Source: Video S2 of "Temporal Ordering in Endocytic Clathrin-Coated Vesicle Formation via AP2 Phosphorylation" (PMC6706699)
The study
The authors study clathrin-mediated endocytosis in human retinal pigment epithelium (RPE) cells. They examine phosphorylation of the clathrin adaptor AP2, the endocytic NECAP proteins, and other proteins of clathrin-coated pits, using structural, biochemical and live-imaging methods.

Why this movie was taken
It compares SNX9, a membrane-remodelling PX-BAR protein, in cells with and without NECAPs. Top row: cell treated with control non-targeting siRNA. Bottom row: cell treated with siRNAs against NECAP1 and NECAP2 together. Columns, left to right: clathrin light chain tagged with EGFP (EGFP-CLCa, labelled CLCegfp; green, marks clathrin-coated structures), SNX9-mRuby2 (red), and overlay. Live two-colour TIRF microscopy, which shows only the basal cell surface. One frame every 2 s, 300 frames, 10 min in total, played 60 times faster than real time; no clock is printed. Scale bars: 5 µm top, 3 µm bottom, so the rows differ in magnification.

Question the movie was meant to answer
How do the SNX9 and clathrin signals at the basal surface compare between control and NECAP1/2-depleted cells over time?

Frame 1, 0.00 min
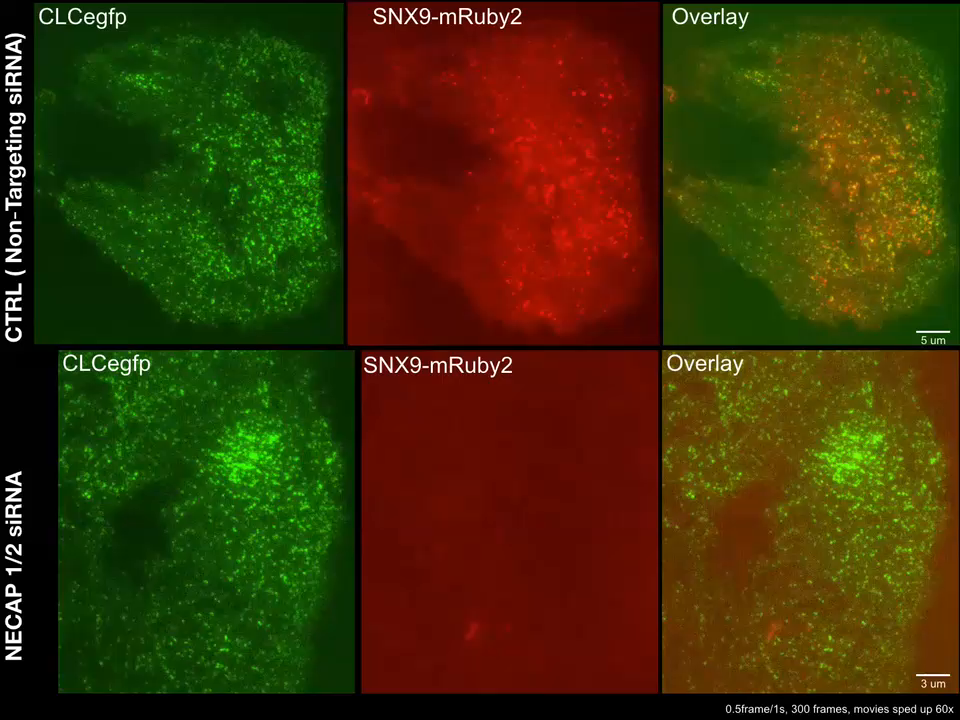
RPE cells take up receptors and membrane at their basal surface through clathrin-coated pits. From other work, AP2 opens on PI(4,5)P2 and cargo and recruits clathrin; kinases phosphorylate its µ2 subunit, and NECAPs bind the phosphorylated AP2 (PMC6739873). SNX9 usually joins tens of seconds after clathrin and before dynamin (PMC5481832), its PX-BAR module sensing phosphoinositides and curvature while its SH3 domain binds dynamin and N-WASP, linking coat maturation to neck constriction, actin and scission. Removing both NECAPs asks whether the coats still gain this late machinery.

Both cells have assembled clathrin: EGFP-CLCa marks hundreds of separate structures across each adherent surface, and the depleted cell also has one dense cluster of them. So NECAP loss has not abolished clathrin assembly, though a single frame cannot show whether these coats mature or internalise. In the control cell, SNX9 sits in puncta and broader patches over a diffuse pool. Over half of the puncta lie on clathrin, while only about one clathrin spot in seven carries SNX9, as expected for a protein present during part of a pit's life. The depleted cell shows no SNX9 on its coats, only one small patch and a fainter spot beside it in the SNX9 channel, which could be SNX9 or autofluorescence. Failed recruitment is one explanation, but even the diffuse cell outline is missing, so lower SNX9-mRuby2 expression could contribute. A large difference in display is less likely, because the haze over bare glass is about as bright in both rows.

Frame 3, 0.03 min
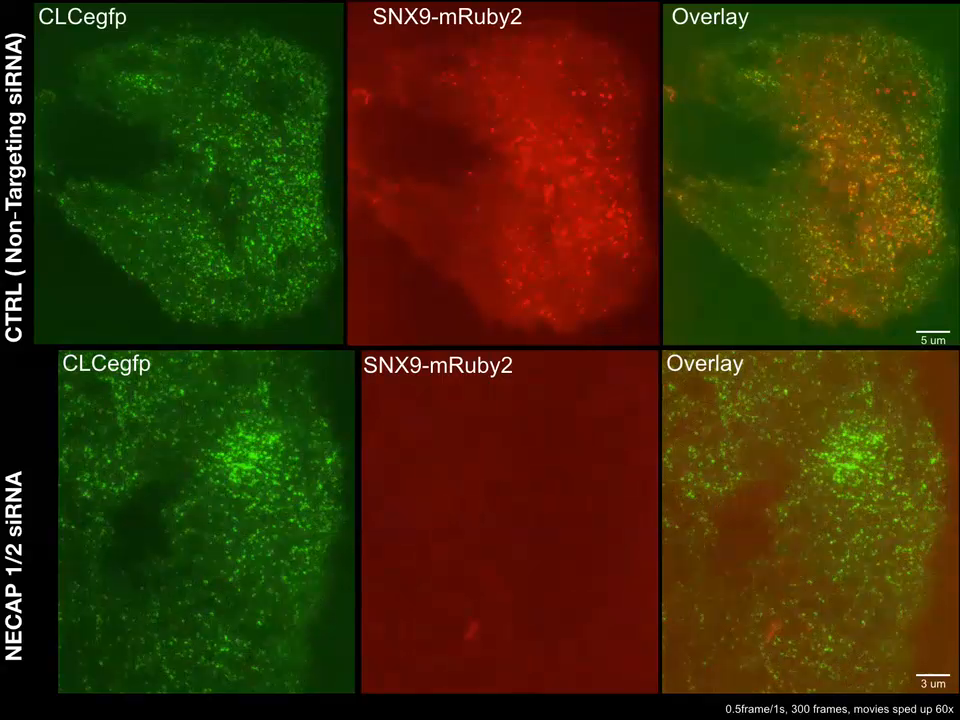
Neither cell changes detectably in these 2 s, which fits the pace of the machinery: in other mammalian cells, a productive coat takes roughly 20 s to over a minute to assemble, bend and pinch off, so one frame interval catches only a small step of that cycle. The control and depleted cells keep essentially the same pattern of EGFP-CLCa structures, including the dense cluster in the depleted cell. The slight softening of individual spots affects the whole picture and should not be read as uncoating.

SNX9 also holds its pattern. In the control cell, the same puncta and patches persist, so they are assemblies lasting at least a couple of seconds rather than molecules briefly touching the membrane. In the depleted cell, the lone patch stays in place but dims, as does the haze over the whole SNX9 channel, so it is a real object but not necessarily SNX9. The many clathrin coats around it show no visible SNX9. Whether they gain it later needs a longer interval.

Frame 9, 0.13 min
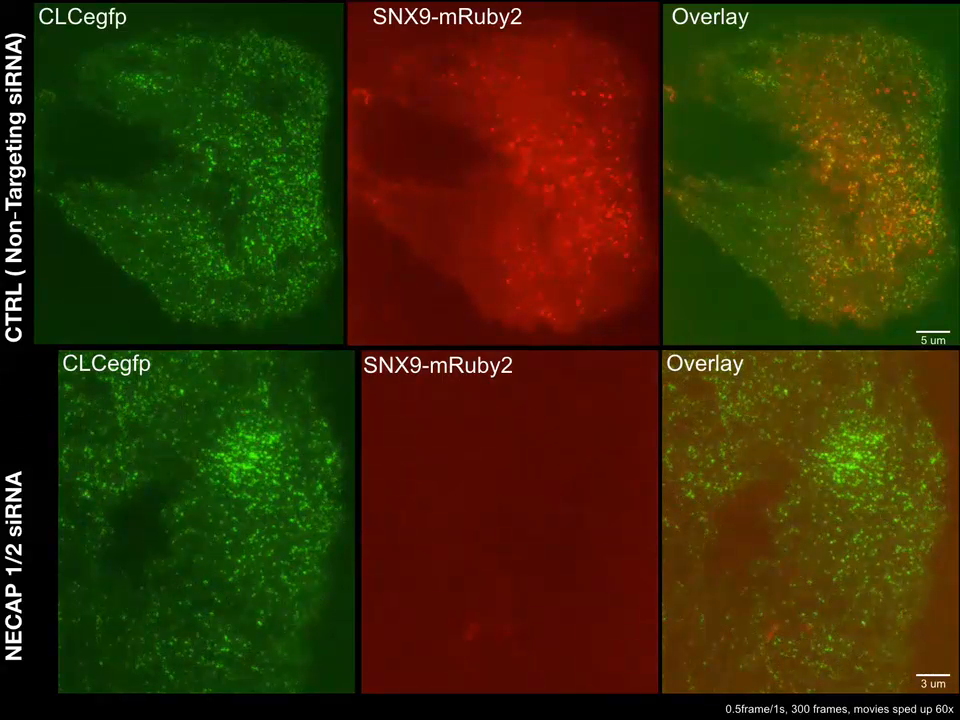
SNX9 exchanges on some of the control cell's basal membrane sites within seconds while others hold. Over these 6 s, several central puncta and patches weaken or change, yet a row of bright puncta near the upper margin stays at nearly constant brightness. The clathrin pattern is largely stable, and there is almost no EGFP-CLCa under that row, so those puncta are probably coat-independent membrane or actin-linked sites rather than late pits. Six seconds is too short to judge whether the pits marked by other SNX9 puncta are internalising.

In the depleted cell, the lone patch in the SNX9 channel dims by about a quarter without moving or changing shape, and the haze around it and over bare glass dims at a similar rate. That parallel points to bleaching rather than SNX9 leaving the membrane. The fainter spot beside it was already there at the start and flickers near background, so nothing is moving between the two. The patch is over a micrometre long, far larger than a single coated pit, and no comparably shaped EGFP-CLCa structure lies beneath it; it may be autofluorescent material. The surrounding coats persist, still without visible SNX9.

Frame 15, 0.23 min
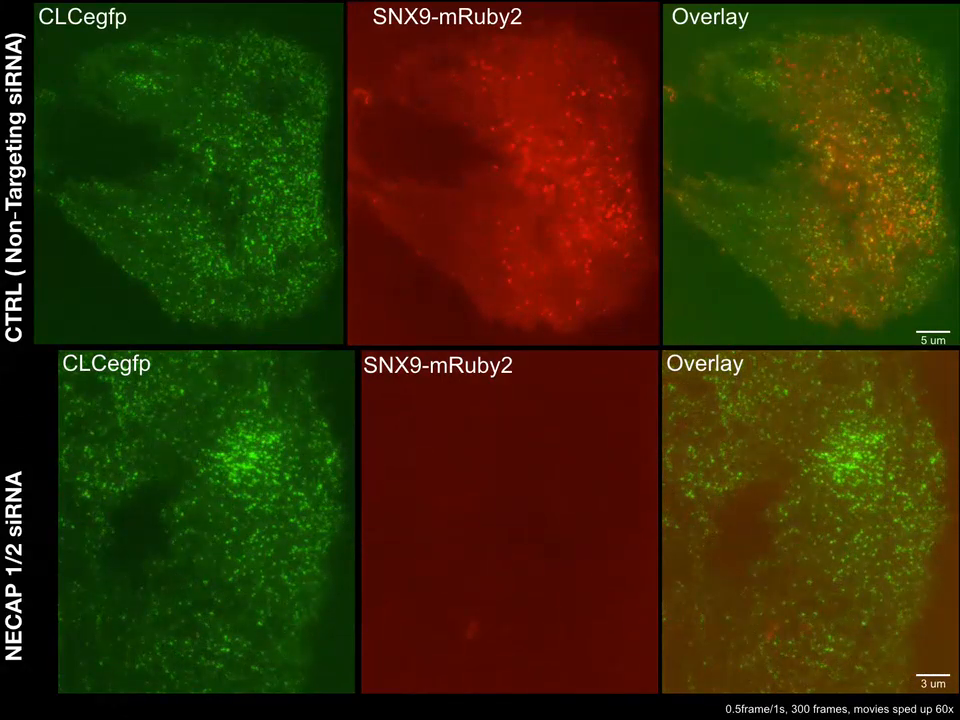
SNX9 keeps redistributing at the control cell's basal membrane while the clathrin array largely holds. Over these 6 s, several SNX9 puncta become distinct in the upper part of the cell, where they were faint or absent, and some central ones fade, yet the row near the upper margin remains. The picture also sharpens overall, so only the clearest gains count. SNX9 probably binds membrane sites as their curvature and phosphoinositides change, then leaves within seconds. Some of these puncta coincide with clathrin and may be late pits, but others, including the row, show little EGFP-CLCa and could be coat-independent actin or membrane sites.

In the depleted cell, the patch in the SNX9 channel stays in place and goes on dimming together with the surrounding haze, as a bleaching object would. The diffuse SNX9 in the control cell does not fall over the same seconds, so the patch is not behaving like that mRuby2 pool. The abundant clathrin structures still show no visible SNX9, though low expression remains an alternative to failed recruitment.

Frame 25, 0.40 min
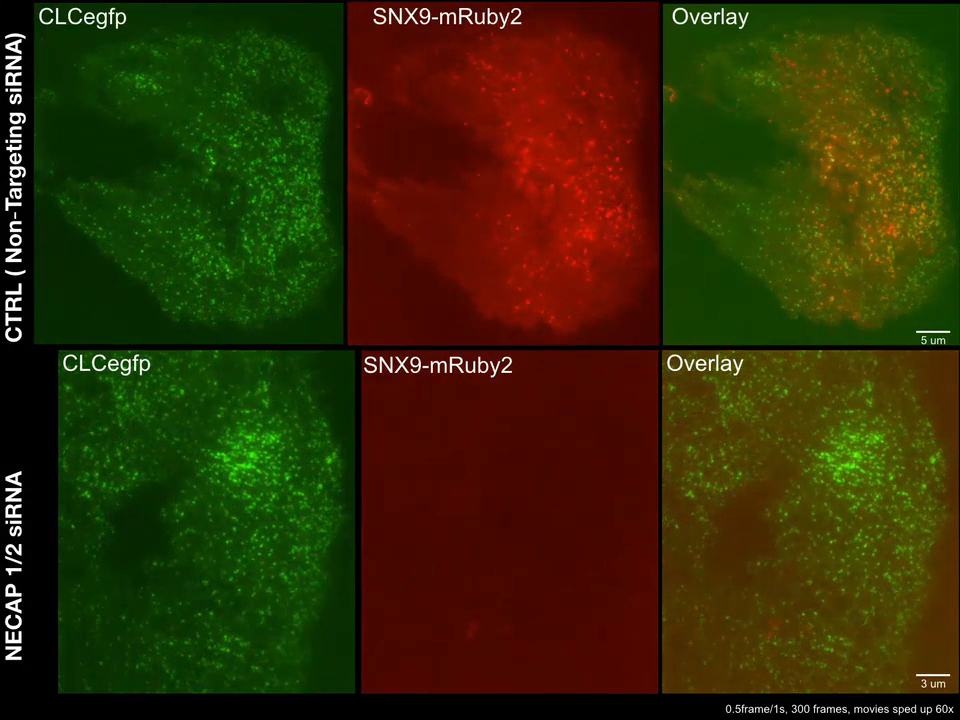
SNX9 is occupying more sites on the control cell's basal membrane while leaving a few old ones. Over these 10 s, distinct puncta increase in the upper left and centre, and many remain in the SNX9-rich region toward the right side. In the row near the upper margin, two of the four bright puncta fade while their neighbours persist. The EGFP-CLCa array keeps its overall pattern, so SNX9 assemblies come and go without wholesale loss of clathrin. The row has almost no clathrin under it, so its losses are more likely unbinding or the end of an actin-linked event than scission of a coated pit. At the left edge, SNX9 outlines a small curved structure with only weak clathrin, probably a ruffle or membrane fold.

In the depleted cell, the patch in the SNX9 channel has dimmed to about a third of its starting brightness, and the haze over that panel has fallen to the same extent, so bleaching explains it. The clathrin array is retained. Coats mature asynchronously, so among hundreds, some should be at a late stage at any moment; none shows clear SNX9 after 24 s. That makes mistimed sampling less likely, but weak SNX9-mRuby2 expression remains possible.

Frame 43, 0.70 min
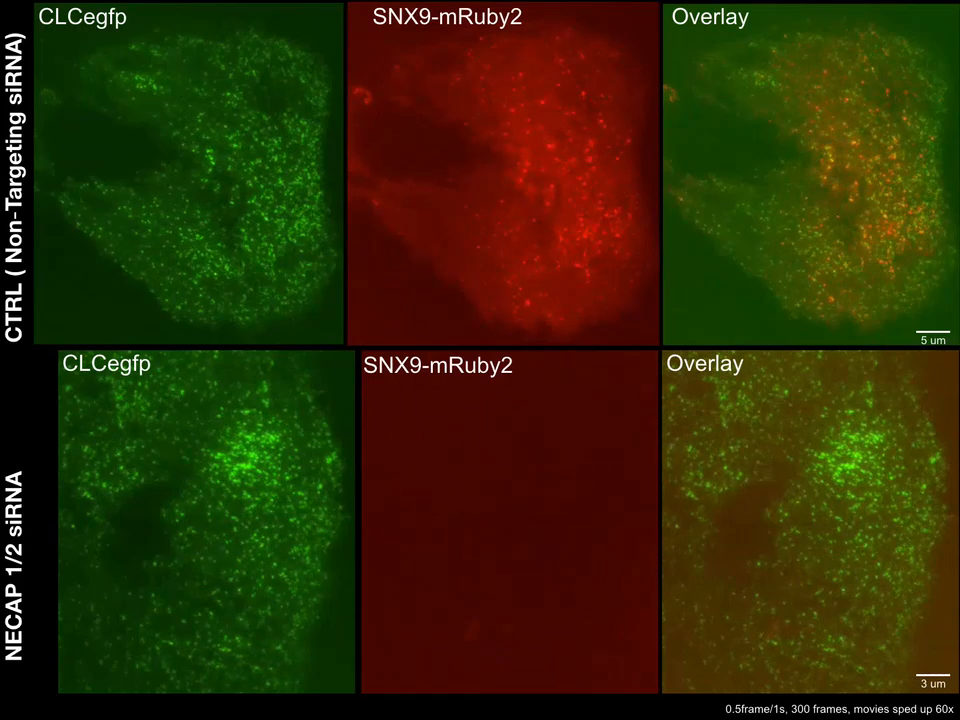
SNX9 keeps cycling on and off the control cell's basal membrane, now over 18 s, long enough to cover much of a short-lived pit's life. Several SNX9 puncta in the central and right-hand regions fade while others brighten. One near the lower margin sits on an EGFP-CLCa spot and has been gaining SNX9 since about 0.25 min; as it reaches its maximum near 0.7 min, the clathrin beneath it drops by about a third. SNX9 peaking as a coat dwindles is what a late-stage pit would show; in other cells SNX9 recruitment peaks around or just after scission (PMC3062526). The elongated central patches and the curved structure at the left edge last through the interval, so SNX9 probably occupies two kinds of site: short-lived puncta and longer-lived membrane or actin-linked assemblies. The clathrin array keeps its overall pattern, which does not exclude replacement of individual coats.

In the depleted cell, the patch in the SNX9 channel fades almost to background, again in step with the haze over the panel. The control cell's SNX9 pool stays bright, so the patch does not bleach like that pool and is probably autofluorescent material. The clathrin structures and dense cluster persist, and still none visibly gains SNX9.

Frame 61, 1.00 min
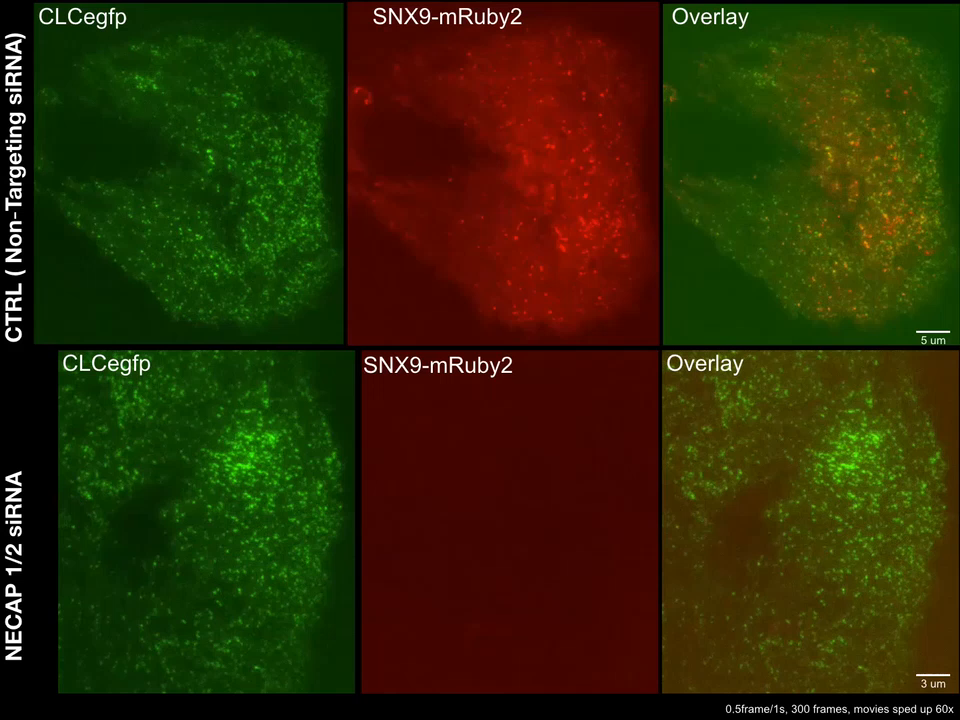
SNX9 completes a visit at the control cell's lower-margin pit candidate: the punctum falls abruptly at about 0.85 min, having built up over roughly half a minute, and the EGFP-CLCa there dwindles to less than half of its 0.4 min level. Loss of both proteins from one spot argues against a stalled coat and fits internalisation, although disassembly of the coat in place would look the same without a vesicle marker. In the SNX9-rich region on the right, an elongated bright assembly becomes more distinct, while the central elongated patches and left-edge curved structure persist. These longer-lived assemblies strengthen the case for two kinds of SNX9 site, the second perhaps linked to actin or stable clathrin-coated areas.

In the depleted cell, the patch in the SNX9 channel sinks into background as the haze around it levels off, while EGFP-CLCa structures and their dense cluster remain. A full minute, enough for many productive pits to mature in other mammalian cells, has passed without visible SNX9 on coats, and the faint signal left in that channel does not follow the clathrin pattern. That is consistent with NECAPs supporting SNX9 recruitment, but the absent diffuse signal still leaves low SNX9-mRuby2 expression open.

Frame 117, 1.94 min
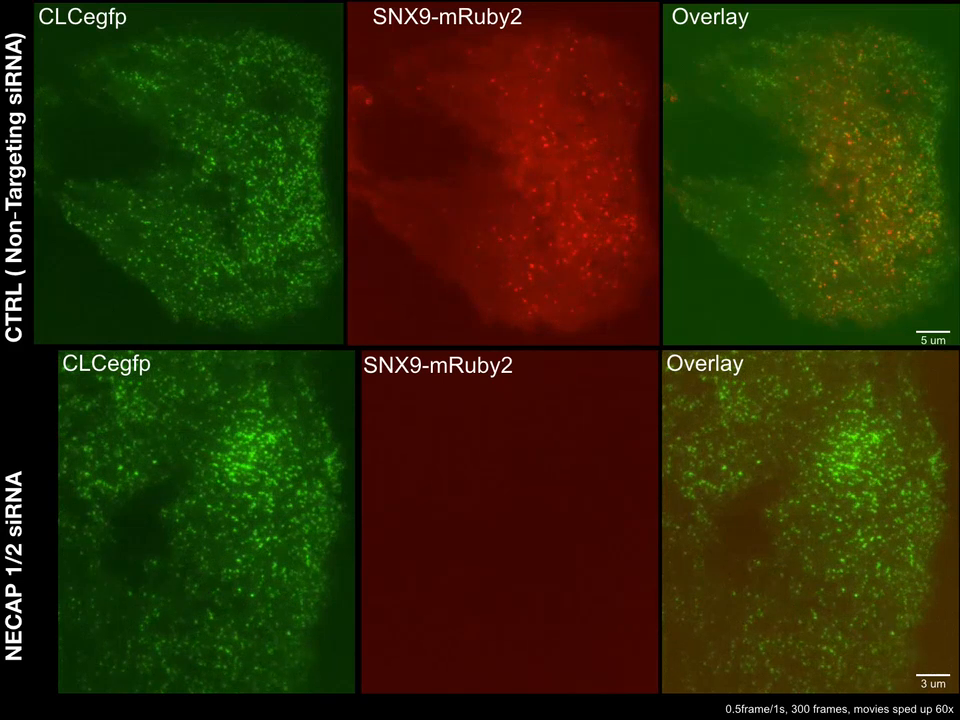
SNX9 is dismantling one larger assembly on the control cell's basal membrane while still occupying many small sites. Over these 56 s, the elongated right-hand assembly breaks up early and separate puncta occupy that region, whereas the central elongated bars, beside a clathrin-poor slit, dim but keep their place. Near them, SNX9 gathers on one of the brightest EGFP-CLCa clusters, climbing from about 1.3 min to a peak near 1.8 min; by 1.94 min both SNX9 and clathrin are gone from that spot. Late SNX9 gain followed by joint loss fits internalisation of a coat or group of pits, though dispersal of a clathrin platform would look similar. My division into short-lived puncta and longer-lived, mostly coat-independent assemblies was therefore too sharp: some large sites turn over within a minute or two, and some sit on clathrin. The left-edge curved structure, with weak clathrin, remains but is smaller and dimmer.

In the depleted cell, the coats and dense clathrin cluster keep essentially the same arrangement, and none visibly gains SNX9 through nearly two minutes. Coats persisting without visible SNX9 fit a defect in late recruitment, but do not rule out poor SNX9-mRuby2 expression.

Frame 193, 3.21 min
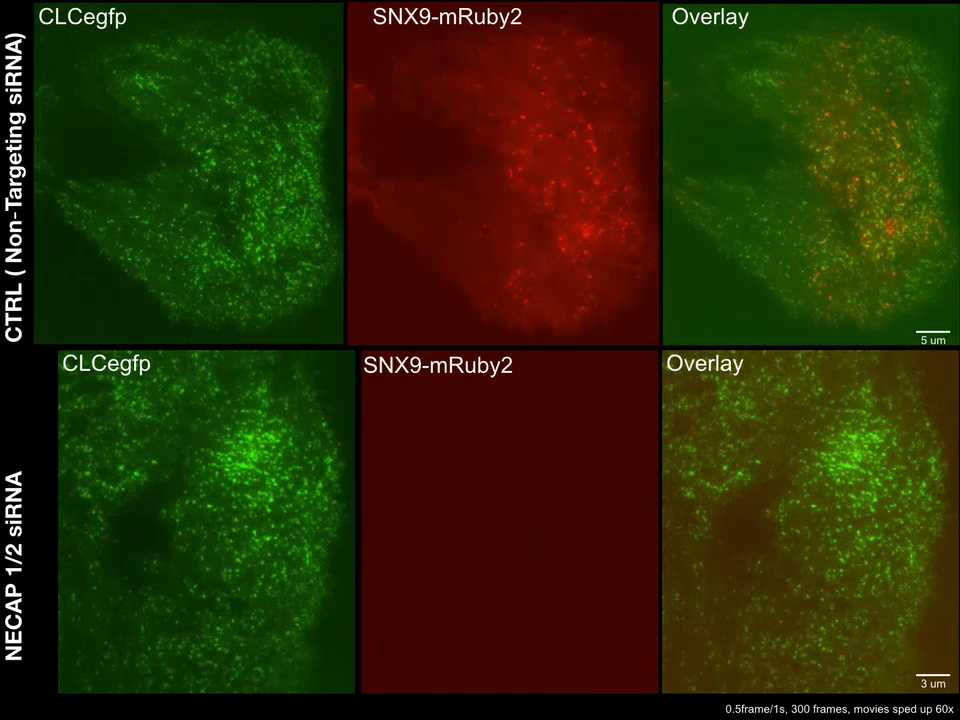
SNX9 is building a new large assembly on the control cell's basal membrane, in the same right-hand region where the earlier elongated one broke up. Puncta crowd together there from about 2.8 min and by 3.2 min form a bright irregular cluster among many clathrin coats, though EGFP-CLCa shows no equally bright structure of the same shape. This membrane is probably a recurring hot spot, where phosphoinositides or actin favour SNX9 binding beyond what individual pits recruit; a group of pits maturing together is another possibility. The central bars also regain SNX9, strongest near 2.75 min, so that site is long-lived rather than dismantled. Elsewhere, SNX9 puncta are replaced within tens of seconds. One near the left-hand margin lasts about 20 s, and a clathrin signal at the same spot rises and falls with it, as expected for brief recruitment to a single pit. The left-edge curved structure fades further.

In the depleted cell, the dense clathrin cluster keeps its place and brightens slightly. After more than three minutes its coats still show no visible SNX9, while SNX9 assembles anew in the control cell; low expression in the depleted cell remains possible.

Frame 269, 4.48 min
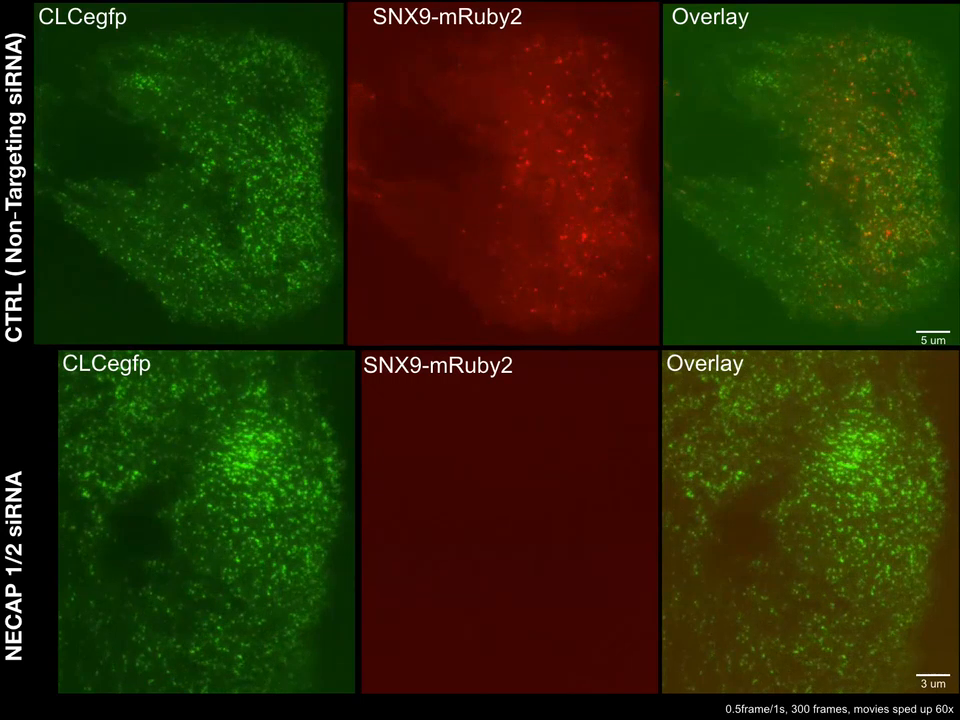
SNX9 disassembles the right-hand cluster it had just built on the control cell's basal membrane, then accumulates again at nearly the same place. The cluster is still bright at 3.4 min, breaks into separate, dimmer puncta by about 3.6 min, and a compact bright spot stands there at about 4.1 min and again at 4.5 min. Clathrin stays equally sharp through the dip, so the change belongs to SNX9 rather than to focus. This recurrence strengthens the hot-spot idea: the local membrane probably keeps favouring SNX9 binding while individual assemblies come and go, although repeated pit formation there could look the same. Near the lower margin, a curved group of SNX9 puncta largely disappears, while EGFP-CLCa coats remain abundant around it, so SNX9 turnover still does not entail wholesale clathrin loss.

In the depleted cell, the dense clathrin cluster and surrounding coats persist without visible SNX9. This extends the contrast to four and a half minutes but cannot separate failed recruitment from low SNX9-mRuby2 expression.

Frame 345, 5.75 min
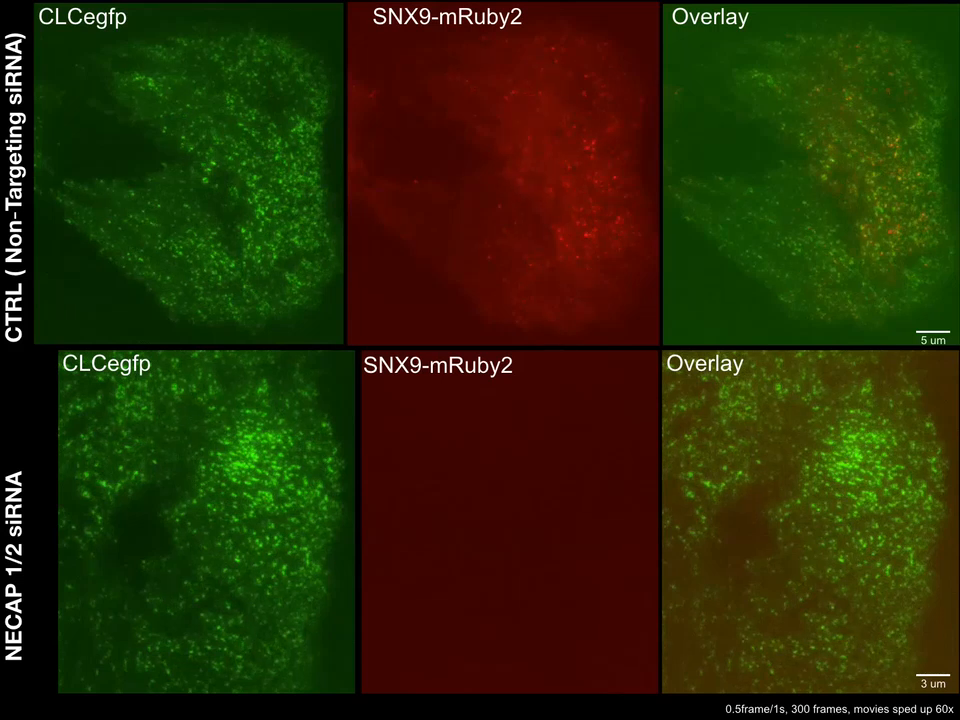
SNX9 withdraws from much of the control cell's basal membrane and keeps a smaller domain along the right-hand side. Puncta in the upper and lower parts of the cell thin out over these 76 s, while the hot spot brightens by about 4.7 min, stays bright until about 5.1 min, then dims and splits into the scattered puncta now seen there. This is its third decline, so the site seems to cycle, with SNX9 assembling for tens of seconds and then dispersing. Bleaching probably contributes to the overall dimming, but the diffuse SNX9 pool remains visible and some puncta in this domain are still bright, so unbinding from individual sites is also likely. EGFP-CLCa coats stay abundant where SNX9 has thinned, so they do not need continuous SNX9 to persist; whether fewer are reaching scission cannot be told.

The depleted cell keeps its coats and dense cluster, still without visible SNX9, leaving the earlier expression caveat unresolved.

